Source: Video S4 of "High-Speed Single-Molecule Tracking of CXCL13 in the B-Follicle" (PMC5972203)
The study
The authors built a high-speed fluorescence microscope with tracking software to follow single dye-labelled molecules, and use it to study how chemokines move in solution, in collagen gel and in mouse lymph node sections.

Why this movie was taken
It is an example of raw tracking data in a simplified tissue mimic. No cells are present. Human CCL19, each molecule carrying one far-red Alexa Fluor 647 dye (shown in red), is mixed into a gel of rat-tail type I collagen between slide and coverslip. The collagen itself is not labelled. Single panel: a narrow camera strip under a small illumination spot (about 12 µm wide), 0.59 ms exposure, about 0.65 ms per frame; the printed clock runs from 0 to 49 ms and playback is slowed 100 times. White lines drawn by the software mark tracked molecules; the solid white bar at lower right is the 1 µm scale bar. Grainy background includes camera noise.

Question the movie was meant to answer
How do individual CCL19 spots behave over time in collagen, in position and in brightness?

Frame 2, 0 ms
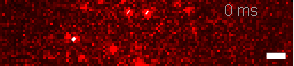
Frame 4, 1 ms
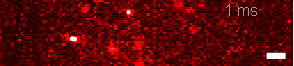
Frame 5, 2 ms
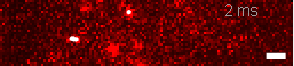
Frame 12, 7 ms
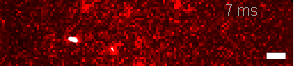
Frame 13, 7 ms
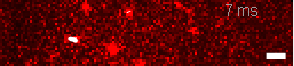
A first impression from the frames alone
Held CCL19 is lost without matching arrivals, which points to dye loss from a static pool and not binding exchange. Seen in frames: five emitters go dark without returning (about 1, 7, 12, 14 and 26 ms). After frame 2 I see no clear new, lasting spot at a previously empty place. The emptied site of the left bright neighbour stays empty for about 35 ms. Established reasoning: at binding equilibrium, captures should about equal releases. Inference: if most losses were releases, several arrivals should appear in the same field. Their absence favours bleaching or long dark states on a held pool that exchanges slowly. The notes left release open at each loss, and this imbalance argues against it collectively. Numbers are small, and a newly prepared or depleting sample need not be at equilibrium.

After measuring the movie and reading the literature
Held CCL19 spots bleach and are not replaced
In one 49 ms movie of a collagen gel, 6 of 12 bright stationary CCL19 spots went out and no bright new stationary spot appeared after frame 2; this is most likely the dye bleaching, as the authors' own movie legend says, and it does not show how fast CCL19 lets go of collagen.

The test that would separate bleaching from release, the loss rate at several laser powers, cannot be run on these movies. What follows is a count and an inference.

Single CCL19 molecules held in a collagen gel appear as fixed spots. Six of 12 bright ones go out for good between frames 2 and 77: the five the reader named and one more at (82,57). One rule, run forwards for losses and on the reversed movie for arrivals, gives 6 to 0 with 6-frame windows and 7 to 1 with 3-frame windows, the extra events being flicker at the edges of bright spots. Bright arrivals lasting four frames or more would have been found in 114-120 of 120 tries; many dim ones would not.

Some results go against a clean story. The spot at (112,49) is dark in frame 1 and lit from frame 2; counting it makes 6 to 1, p 0.063 instead of 0.016. The spot at (177,4) is dark for about 5 ms and returns. Five of six losses come early.

The best explanation is ordinary photobleaching. The supplement labels this movie as showing an immobile population and stepwise photobleaching, and Fig S1d plots such steps. The gel was lit at 2,300 W/cm2, and immobile molecules were bleached on purpose. A pooled lifetime of about 61 ms suits this.

Slow exchange is not shown. New spots measure how often bright molecules are captured, not how often bound ones leave. Few bright mobile molecules are visible after the first frames, and a molecule spreads only about 1.3 µm during the movie, so released molecules would also go unreplaced. In the other direction, binding can continue while bleaching removes bound dye, as for dye on DNA (PMC5687005). The count does speak against every loss being a release matched by a bright capture; it leaves one or two releases open.

The imbalance does not repeat strongly. The same rule gives 5 losses and 4 arrivals for CXCL13 in collagen, partly one spot relocating, and 1/0 and 2/2 on heparan sulfate, where unbound chemokine had been washed out and an ON event need not be binding.

The nearest paper is the source itself, which already names the cause. New is only the loss/arrival count for one field, which yields no bound lifetime. Spaced exposures or a power series would settle the cause.

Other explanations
Long AF647 dark state rather than true bleaching (about 10% as the main cause; about 25% for at least one of the six). For: (177,4) returns after about 8 frames; Fig 2A shows CCL19 photoblinking; PMC4444241 finds OFF times from milliseconds to tens of seconds in thiol buffer. Against: the six dark runs last 35-73 frames.
Release from collagen into a depleted bright pool (about 8% as the main cause; one or two of six quite possible). For: in Video 5 a CXCL13 spot leaves (195,37) as one appears at (182,27), about 0.7 µm away, and another pair about 1.2 µm apart at frames 27-29. Against: no such pair in Video 4; but a freed molecule could escape between frames.
Steady binding exchange, every loss matched by a bright capture: disfavoured (0 of 6 expected, p 0.0025; if only half the losses were matched, p 0.05). Counting the frame-1 event weakens this (6/1, p 0.063).
Defocus, drift or display artefact: about 2%.

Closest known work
Nearest: PMC5972203 (opened), the same movie with the same cause, stepwise photobleaching. Left as new: only the count of 6 losses to 0 bright arrivals, and its contrast with 5/4 in Video 5.
PMC5687005 (opened, passages): dye binding to DNA with bleaching as the off switch; arrivals balance bleaching. Same accounting, other system.
PMC4444241 (opened, passages): AF647 switching against laser intensity; thiol buffer, immobilised antibodies.
PMC5482060 (opened, passages): residence times need bleaching correction and several frame intervals; nuclear proteins, seconds.
PMC4821244 (opened, passages): FGFs in pericellular matrix, FRAP half times 16-49 s; other proteins and matrix.
PMC3398970 (search result only, not opened): single-molecule FGF2 in pericellular matrix.

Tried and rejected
Fixed camera pattern: spot maps do not correlate between movies (0.007, 0.000, 0.063). Drift or defocus: rejected. Detector bias to losses: rejected by pasted signals, BSA and time reversal. Hidden arrivals at the edges: traces show none lasting. Shutter opening as cause of the frame-1 dark state at (112,49): not supported, background is full in frame 1, unlike Video 7. A check used unequal darkness cutoffs for arrivals and losses in the other movies; its arrival counts there are discarded and replaced by a check. A check's BSA script failed on grey images and was rerun.

